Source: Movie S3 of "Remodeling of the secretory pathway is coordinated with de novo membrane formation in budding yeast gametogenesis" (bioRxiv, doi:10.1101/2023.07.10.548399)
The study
The authors film Saccharomyces cerevisiae (SK1 strains) induced to sporulate. In meiosis II each haploid nucleus is enclosed by a newly made membrane, the prospore membrane (PSM), which becomes the spore plasma membrane. They study endoplasmic reticulum exit sites (ERES), where COPII transport carriers form, in normal and mutant cells.

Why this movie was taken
It shows a sed4Δ mutant, lacking Sed4, a non-essential relative of Sec12 proposed to stimulate the Sar1 GTPase used in COPII assembly. Green is Sec13-GFP (COPII outer coat, marks ERES); red is mCherry-Spo20(51–91) (marks the PSM). Single two-colour panel, 120 frames, live super-resolution spinning-disk confocal imaging (SCLIM). According to the methods, stacks of about 50 planes 0.2 µm apart were deconvolved and shown as maximum projections. Cells were held under an agarose pad with potassium acetate. Frame interval and scale are not given; no clock or scale bar is visible in the two frames seen.

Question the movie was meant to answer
In cells without Sed4, how do the PSMs and the Sec13-GFP signal inside and outside them behave over time?

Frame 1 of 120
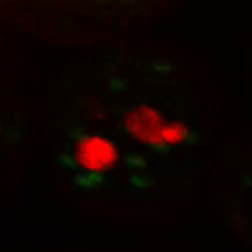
This diploid yeast cell is in meiosis II, building the plasma membranes of its future spores while its ER still feeds the secretory pathway. Normally, post-Golgi vesicles fuse at the four spindle pole bodies, and each resulting PSM grows as a cup around a haploid nucleus, then closes. Much of the supply starts at ERES, where Sec12 loads Sar1 with GTP, and Sar1 recruits the inner COPII coat and then the Sec13-containing outer coat. Each spore must also end up with working exit sites inside its own membrane. Without Sed4, the test is whether PSMs still grow and close, and whether Sec13 assembles inside them as well as in the surrounding cytoplasm.

PSM formation has already begun: mCherry-Spo20(51–91), which binds acidic lipids of the PSM, marks one compact, intense body and a dimmer, larger one abutting a small bright one. These are probably early PSMs seen at different angles. A much fainter patch of the marker lies apart from all three; it could be a small fourth PSM, or another acidic membrane. COPII assembles without Sed4, since about ten Sec13 puncta are scattered through the cytoplasm, several close to the PSMs. No distinct punctum lies inside a PSM, although a projection through such intense membrane signal could hide a weak one.

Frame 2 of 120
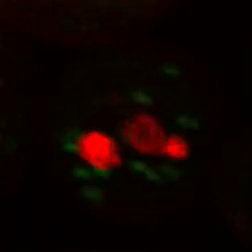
The PSMs are probably still early cups shifting and turning with the spindle poles and nuclei they attach to. The large, dim PSM now shows a rounder rim around a darker centre, as expected of a hollow membrane seen roughly down its axis, which supports the earlier idea of different viewing angles. The small bright PSM stands out more clearly beside it, and the intense one has gained a dimmer extension on one side. That could be membrane added by vesicle fusion, but tilting would look the same in a projection, so one interval does not establish growth.

The Sec13 population has rearranged while staying at roughly nine or ten puncta. Exit sites move with the ER and COPII coats turn over, so I cannot match most puncta individually between frames. Without Sed4, the cytoplasm thus keeps its COPII assemblies, several against the PSMs, but none is distinct inside, even in the dim PSM, where masking should be weaker.

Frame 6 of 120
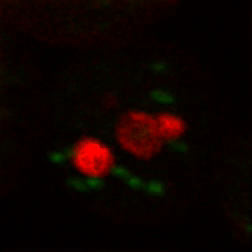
The PSMs are changing from compact caps toward open, hollow cups, probably as vesicle fusion adds membrane that curves around the nuclei. The intense PSM shows this best: its dimmer side has developed step by step into a rounded rim around a mottled, darker interior. Its outline is hardly larger, however, so reshaping or turning fits as well as net growth. The dim PSM is modestly larger and has not faded, so bleaching alone does not explain its neighbour's loss of intensity. The small PSM has swung to another side of the dim one, broader and less intense, which suggests the PSM–nucleus units are still mobile.

Without Sed4, the cytoplasm keeps about nine or ten Sec13 puncta, including a row of three beside the intense PSM. Faint, diffuse Sec13 signal comes and goes over the dim PSM's centre, but it forms no stable punctum and could lie above or below the membrane in this projection. Exit sites inside PSMs therefore remain unproven.

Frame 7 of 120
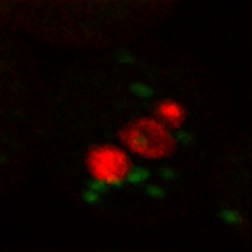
The three PSMs turn and shift, probably as the nuclei and spindle poles they are attached to move. The intense PSM has lost the mottled, darker interior I took as a sign of opening and again looks filled, so its earlier change was probably at least partly a change of tilt. The small PSM now shows a bright cap with a dimmer skirt, as expected of a cup seen from the side. The dim PSM shows its clearest rim yet around a dark centre, now elongated, with little net growth.

The new feature is a weak but compact Sec13 focus within the dim PSM's outline, off-centre. It could be an exit site on ER or nuclear envelope inside the cup, but a cytoplasmic site above or below the membrane would project the same way. Persistence and movement with the PSM would favour the first. Sec13 overlapping the intense PSM's edge is probably one of the adjacent cytoplasmic sites. Outside, Sec13 puncta remain numerous and have rearranged, so COPII assembly continues without Sed4.

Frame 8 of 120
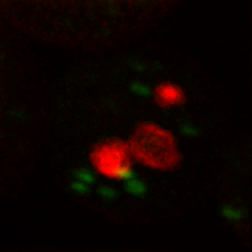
The weak Sec13 focus inside the dim PSM did not last: only a faint haze remains over its darker centre. This weakens the case for a stable exit site there. A cytoplasmic site passing above or below would explain its loss, as would a short-lived COPII assembly inside, so neither is excluded.

The PSMs are also moving independently. The small one has separated from the dim one, which now touches or overlaps the intense PSM, probably as their nuclei shift. The intense PSM again has a bright part and a dimmer side, and this back-and-forth fits tilting better than steady growth.

Sec13 at the intense PSM's edge is stronger and straddles the membrane outline. Its continuity with signal outside suggests a cytoplasmic exit site against the PSM, though one at the cup's mouth would look similar. Roughly nine puncta persist outside, but two below the dim PSM are no longer in place, having moved or disassembled.

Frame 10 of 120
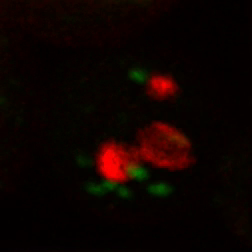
The PSMs are enlarging as well as turning. The dim PSM's outline now covers about one and a half times the area it had at the start, the intense one is also larger, and the small one, now standing alone, has grown too. Tilting makes an outline fluctuate, so a sustained increase in all three is better explained by vesicles adding membrane. The intense PSM now looks like a cup in side view: its bright signal forms a crescent on the side away from the dim PSM, and a thinner skirt reaches toward it. The bright part is probably the thicker or more steeply viewed base.

Weak Sec13 signal appeared inside the dim PSM's outline and at its rim, then lay as a streak along the rim. The nearby cytoplasmic punctum shifted onto that edge over the same interval, so the streak is probably that site seen above, below or against the membrane. This makes projection a likelier explanation for the earlier inside focus too.

A stronger Sec13 site overlaps the intense PSM's skirt, possibly near its mouth. About seven puncta remain outside in this cell. A distant one seen at frames 7 and 8 near the edge of the field, which then went out of view, lay beyond this cell's outline in a neighbour, so it does not count as a loss.

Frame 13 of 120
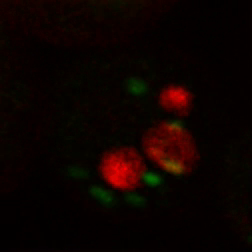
The dim PSM now carries Sec13 at two places on its rim, probably cytoplasmic exit sites lying against the membrane. The weak streak persisted over several frames, moved along the rim and now projects slightly beyond it, toward the small PSM. That favours a site against or at the edge of the membrane rather than well inside. A second, stronger signal appeared on the opposite rim just as the cytoplasmic punctum beside it disappeared, so that punctum probably moved into overlap. A site just inside the cup, or at its mouth, would project similarly.

The intense PSM has gone from a crescent with a skirt to a rounder, more evenly labelled body and has parted from the dim PSM. Turning probably explains the change of shape, but its outline and the small PSM's have each also gained a little area, so membrane is still spreading. The small PSM has moved back toward the dim one.

About five Sec13 puncta remain clear of the PSMs; with the two rim sites, the total is similar to before, so fewer free puncta probably reflects relocation rather than COPII loss.

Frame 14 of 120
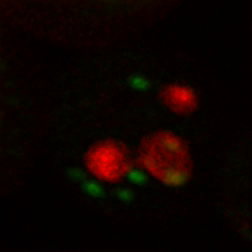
The exit sites partly travel with their neighbouring PSMs, probably because the ER, nuclei and membranes shift together. The dim PSM moved away from the small one, and the stronger Sec13 site on its far rim moved with it by a similar amount. Three free cytoplasmic puncta likewise shifted in the same general direction as the intense PSM. Since those puncta are outside, moving with a PSM is weaker evidence for an enclosed site than I suggested at frame 7.

The weak Sec13 site near the dim PSM's opposite rim moved further than the membrane, from slightly beyond the outline to clearly within it. That weakens my reading of a site confined to the edge: it could have entered through an open mouth, or slid above or below the membrane, and turning of the cup would add to either.

Five free puncta remain, so COPII assemblies persist without Sed4. One frame adds little to either large PSM, but both outlines are well above their starting size, so expansion is continuing slowly. No PSM has visibly closed.

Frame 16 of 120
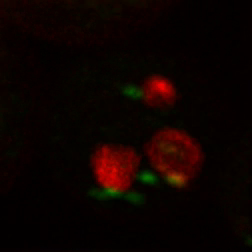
The PSMs still look like open-ended cups being carried and turned with their nuclei, and they are still growing. The intense PSM has changed from round to tapered, with a broad, flat, dimmer end opposite a brighter, narrower one. This fits a cup seen from the side with its mouth at the flat end. Its outline gained roughly an eighth in area over these two frames, which could be wall extending toward the mouth as well as a more favourable view. The small PSM again shows a bright cap and dim skirt, and the dim PSM a rounder, more continuous rim, which need not mean it has closed.

The weak Sec13 site has stayed within the dim PSM's outline for three frames, longer than the earlier transient focus. However, it ended up nearer the opposite side as the PSM moved past it, so it is either mobile inside or above or below the membrane. The stronger rim site briefly projected beyond the edge, favouring a cytoplasmic position.

Five other Sec13 puncta persist without Sed4. One now touches the intense PSM's narrow end and another the small PSM.

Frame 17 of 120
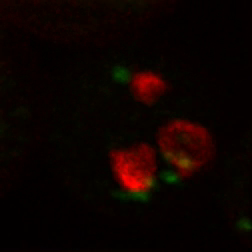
The intense PSM now reads more convincingly as an open cup in side view: its brightest membrane lies at the narrow end, dimmer walls rise from it, and the broad end is slightly notched, as expected at a mouth. The outline is not clearly larger, so this probably reflects turning rather than growth. The small PSM has become tapered, probably for the same reason, and its adjacent Sec13 punctum moved with it.

The stronger Sec13 site on the dim PSM, which I placed in the cytoplasm at frame 16, now lies inside the outline, with faint membrane extending beyond it. That weakens my reading: the site may be at the cup's mouth, inside, or above or below a tilting membrane. The weak inner site has faded to a trace, while a faint signal on the nearby rim is clearer.

Without Sed4, exit sites still cluster beside the PSMs; one at the intense PSM's base now overlaps its edge, but none is securely enclosed.

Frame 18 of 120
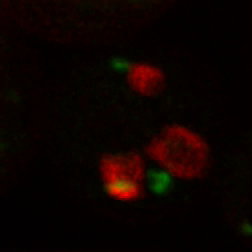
Without Sed4, the Sec13-marked exit sites regroup around the cups rather than settling inside them. Both Sec13 signals along the dim PSM's lower side have disappeared from its outline, while the cytoplasmic punctum beside it has become a larger, lobed body. The sites probably moved out and clustered with it, favouring a position outside or near the mouth, although disassembly and separate growth of the neighbour would look the same.

At the intense PSM, the elongated Sec13 site just outside the base has gone, and a similar band now overlaps the membrane, reaching slightly past one side. If these are the same site, and the narrow end is the closed base, it could not have crossed directly into the cup, so it more likely lies above or below the membrane.

The dim PSM's protruding membrane now points toward the intense PSM, and the small PSM is rounder, consistent with turning. The small PSM's exit site stays attached. Fewer separate Sec13 bodies therefore probably reflects clustering rather than COPII loss.

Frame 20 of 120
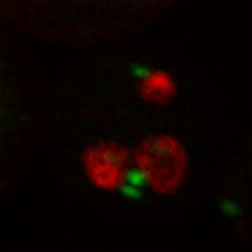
Without Sed4, the regrouped exit sites have consolidated: the lobed cluster has condensed into one compact site between the two larger PSMs, nearly twice as bright at its peak as any single site two frames ago, as expected if several sites coalesced there. A second compact site lies beside it. The Sec13 band over the intense PSM's base cleared as that second site appeared just outside, which supports a cytoplasmic site that had lain above or below the membrane, although the lobed cluster could instead have split.

The three PSMs turned almost as one unit, by about 20° over these two frames, while keeping nearly the same spacing. The whole cell may have rotated, or the nuclei and their PSMs turned together inside it; either would explain why the small PSM again shows a cap and dim skirt and the intense PSM has lost its flat, notched end. Their outlines did not enlarge over this interval.

Weak Sec13 signal has also persisted for two frames within the outlines of both larger PSMs. Limited COPII assembly inside is possible, but projection could produce it too. The strong sites remain outside, with one still beside the small PSM.

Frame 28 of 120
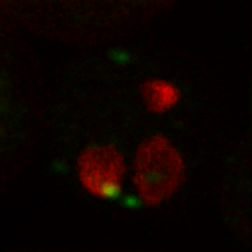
Without Sed4, the dim PSM repeatedly carries weak Sec13 signal within its outline. It shifts from one half of the PSM to the near rim, then returns as streaks and finally a soft focus near the centre. This recurrence makes limited COPII assembly inside more plausible than the single early focus did, but a site above or below could still explain it. It remains much weaker than the outside sites; similar signal in the intense PSM is only intermittent.

The strongest exit site briefly overlapped the intense PSM's edge, withdrew, then returned over its base while its partner stayed outside. That movement favours a cytoplasmic site against the membrane. A faint new Sec13 site has appeared on this PSM's other side and stays clear of it. The small PSM's exit site has drifted clear, so the attachment I described was only temporary.

The two larger PSMs are still expanding: the intense one's outline is now about one and a half times its starting area and the dim one's nearly twice, while the marker over both grows dimmer. Turning cannot easily produce such a lasting, one-way increase. The small PSM has not enlarged since frame 20, so its growth seems to have stalled.

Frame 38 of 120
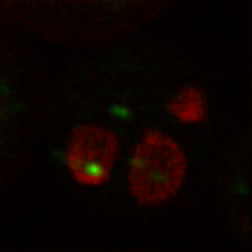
Without Sed4, both larger PSMs are spreading as Sec13 becomes more persistent within their outlines. Each outline has gained about a fifth in area over this interval, while the small PSM has not grown. The intense PSM is longer and dimmer above its still-bright base, and the dim PSM is broader. Their labelling now looks alike, as expected if membrane extends around the nuclei, though bleaching could contribute to the dimming.

In the dim PSM, Sec13 resolved from a soft focus into two weak foci that persisted while the membrane changed shape. This is the best evidence yet for limited COPII assembly inside, although one focus now lies at the rim and could be outside.

At the intense PSM, the two strong sites joined into a band along the base, which shortened, shifted across it and became one compact focus within the outline, brighter than either site before. The sites have probably merged, though alignment in depth is possible; enclosure is unproven. A much weaker spot lay beside the band, further into the cup, in most of these frames. It could be a first internal site, or a fragment of the band. A separate exit site, probably the one that had drifted clear, crossed the small PSM's edge and left again, showing that overlap alone does not mean capture.

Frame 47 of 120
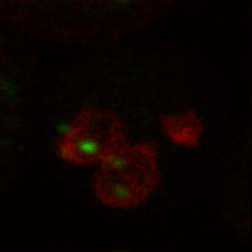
Without Sed4, the dim PSM now probably holds two weak exit sites on its enclosed ER or nuclear envelope. The focus I left at the rim at frame 38 moved well inside, and both foci stayed resolved as the PSM shifted against its neighbour. Their spacing changed, as expected of mobile sites, and they remain weaker than the strongest site. One of them has just moved to where the two large PSMs overlap, so it could now belong to either or lie between them; the other is well inside. Sites above or below are not excluded, but would have had to track the PSM throughout.

The strong site at the formerly intense PSM behaves differently: it became a band, twice reached the base's outer edge, and is again a compact focus inside the outline. That favours a cytoplasmic site sliding over the base as the cup turns. The free punctum above this PSM slid along its edge in the last two frames and now touches its side, dimmer than before, so it relocated rather than disassembled.

This PSM is broader, with dimmer walls around a darker interior, consistent with spreading membrane. The small PSM stays compact, so the PSMs differ in extent.

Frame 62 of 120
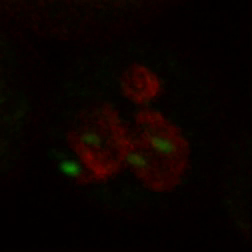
Without Sed4, the formerly intense PSM now separates two kinds of Sec13 site. The strong one, joined at the start of this interval by the punctum from this PSM's side, slid from over the base to the edge and then completely clear. Its overlap was therefore not lasting capture, and it is probably cytoplasmic. As it withdrew, a weaker focus became distinct within the outline and has stayed there over several frames. It may be an exit site on enclosed ER that the strong signal had masked, or a fragment of that site lying above or below the membrane. A third, faint focus crossed to this PSM's opposite rim and faded away.

The dim PSM still holds two foci, one now brighter, so COPII assembly inside it remains likely. Both could be followed through the interval: one stayed in the overlap with the neighbouring PSM for several frames, came back beside the other near the centre, and then separated again toward the rim. Their identities could have been exchanged where they nearly touched, and the one now near the rim could be outside.

The small PSM swung round toward the dim one and shows a ring with a darker centre, probably its cup seen down the axis, still without distinct Sec13.

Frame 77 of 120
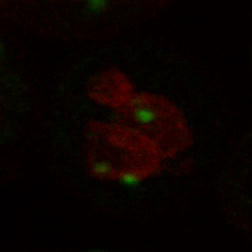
Without Sed4, the dim PSM's two exit sites have probably merged on its enclosed ER or nuclear envelope: the two Sec13 foci drew together, touched, then became one brighter, compact focus well inside the outline. Its total signal is about the sum of the two before they met, so joining explains its brightness without extra coat assembly. It has persisted while the PSM shifted, and is now at least as bright as the site outside. This makes the rim focus I doubted at frame 62 more likely internal, although alignment in depth could also make two foci look like one.

The PSMs and their neighbouring sites turned together, so much of the movement is rotation. The formerly intense PSM showed a flat, slightly notched end opposite its bright base on the way, as expected of a cup that is still open. The strong cytoplasmic site travelled round the base, overlapped its edge and now straddles it, again without evidence of capture. That PSM's weak focus reached the rim and moved inward again, so its enclosure remains uncertain.

A faint membrane patch emerged beside the base, moved with the group and may be a fourth, poorly labelled PSM. The small PSM still has no distinct internal site.

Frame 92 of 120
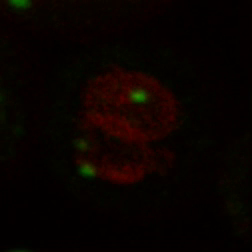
Without Sed4, the dim PSM keeps one robust Sec13 focus, probably an exit site on its enclosed ER or nuclear envelope. The focus briefly stretched into two lobes, then became compact again and stayed well inside the outline as the membranes turned. The lobes suggest that the merger I proposed at frame 77 was incomplete then, or that two sites were lying close together.

The formerly intense PSM has no comparably secure site. Its weak focus drifted to the faintly labelled side and now sits at the rim, so it may be at an open mouth or outside. The strong site swung clear, then returned to straddle another part of the edge, again behaving as cytoplasmic.

The small PSM slid across the dim one until their outlines joined, more likely overlap in depth than fusion. The faint patch now has a rounded outline, supporting a small fourth PSM, without distinct Sec13. Only about three distinct Sec13 sites remain around this group; clustering, COPII loss or bleaching could contribute.

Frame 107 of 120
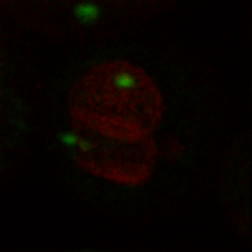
Without Sed4, the dim PSM still keeps its strong Sec13 focus, probably an exit site on enclosed ER or nuclear envelope. The focus moved nearer the far rim and varied in shape, but never left the outline as the PSM turned and became rounder. This persistence strengthens the case for COPII assembly inside, although the projection cannot show whether the membrane has closed.

The formerly intense PSM still has no secure internal site. The strong site slid along its faintly labelled side and became indistinguishable from the weak one. It crossed inside the outline, then the two separated and the strong site emerged outside, leaving the weak one just within the rim. Again, overlap did not mean capture; the weak site could be at an open mouth or above or below the membrane.

The small PSM is no longer separable from the dim one, probably hidden by overlap. The possible fourth PSM is fainter, and PSM labelling generally is dimmer, so bleaching may contribute.

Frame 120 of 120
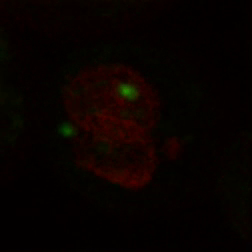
Without Sed4, the two larger PSMs end the movie unequally supplied with exit sites. The dim PSM keeps its strong Sec13 focus, which has now moved inward from the rim and varied only slightly in brightness and shape along the way. This is the movie's best case for COPII assembly on enclosed ER or nuclear envelope. The formerly intense PSM shows only weak Sec13 signal, which moved to its border with the dim PSM, was lost, reappeared inside the outline and ended as a faint haze. That suggests unstable or sparse coat assembly, though a site above or below could look the same. The strong site beside it overlapped the edge again and withdrew, so it still behaves as cytoplasmic.

The possible fourth PSM is compact and clearer again, so its fading at frame 107 was probably orientation or depth rather than loss. Neither larger PSM grew over these frames, and closure remains unproven. Sed4 is therefore not needed to start PSMs or enlarge two of them, nor probably for all internal COPII assembly. Supply inside looks poor, however: in the study's wild-type movie, PSMs covering a similar share of the cell hold about a dozen Sec13 foci, several in each, and almost none remain outside. That is a comparison of single cells.

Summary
The cell builds spore plasma membranes by delivering secretory vesicles to PSMs around the meiosis II nuclei, a supply that starts where COPII coats form on the ER. Without Sed4, this pathway still operates, but exit sites inside the PSMs stay few. At frame 1, three compact PSMs, and a faint patch that may be a fourth, lay among about ten cytoplasmic Sec13 puncta, with none distinct inside. Turning explains many changes of shape, yet the PSMs also grew steadily: the two larger outlines roughly doubled in diameter, mostly by about frame 60, while the small PSM stopped growing near frame 20. Cytoplasmic puncta coalesced beside the larger PSMs at frames 17–20. Weak Sec13 recurred within the dim PSM from about frame 20, resolved into two foci from frame 32, and became one strong focus near frame 68 that lasted to frame 120. The other large PSM had only a weak focus that was later lost. One strong site remained outside. Frame interval is unknown, so rates cannot be given.

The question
Partly answered. Without Sed4, two PSMs expand substantially (compare frames 1, 47 and 120), but closure cannot be established. Outside, Sec13 puncta fall from about ten to about one, largely through clustering. Inside, no punctum is secure early; the dim PSM then carries two weak foci (frame 47) and later one persistent focus (frames 77–120), probably enclosed. Projection prevents proof: the strong site overlapping a PSM at frame 47 later left it. The study's other movies place this cell between two extremes. In the wild-type cell, Sec13 foci appear in every large PSM while it is still small, reach about a dozen, and the PSMs come to fill about half of the cell's projected area. In the gip1Δ cell, PSMs stay small, at about a fifth of the area, and nearly all puncta stay outside. Here PSMs level off at about a third. Loss of Sed4 therefore probably reduces internal exit sites and PSM extension. These are single cells, and timing cannot be matched.

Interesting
1. Exit sites become fewer and brighter by joining. The strongest site nearly doubled in peak signal as puncta coalesced (frames 16–20), and the dim PSM's merged focus carried about the summed signal of its two parts (frames 64–68). Total Sec13 in puncta also roughly halves after frame 20, but the PSM marker falls about as much, so bleaching may explain that. In growing sed4Δ cells, Sec16 partly leaves exit sites for the cytosol (PMC10184828), which could favour fewer sites here. Imaging Sec16 with an ER marker in unprojected stacks would test this.

2. The two larger PSMs receive unequal Sec13. Coat assembly may start independently in each, or depend on how much ER each encloses. The wild-type PSMs look more evenly supplied. I am moderately confident of the inequality in this cell. Labelling ER, Sec16 and Sar1, then following spores to maturity in many sed4Δ and wild-type cells, would test whether it is typical and matters.

3. PSM expansion is uneven: the small PSM stalled while its neighbours kept growing, and no distinct Sec13 was ever secure inside it; the possible fourth stayed tiny. Poor local membrane supply could explain this. So could differences between spindle poles, since in other work low acetate leaves fewer poles modified and fewer PSMs made (PMC10890087). My confidence in the cause is low. Three-dimensional measurement with spindle pole and nuclear markers would test it.

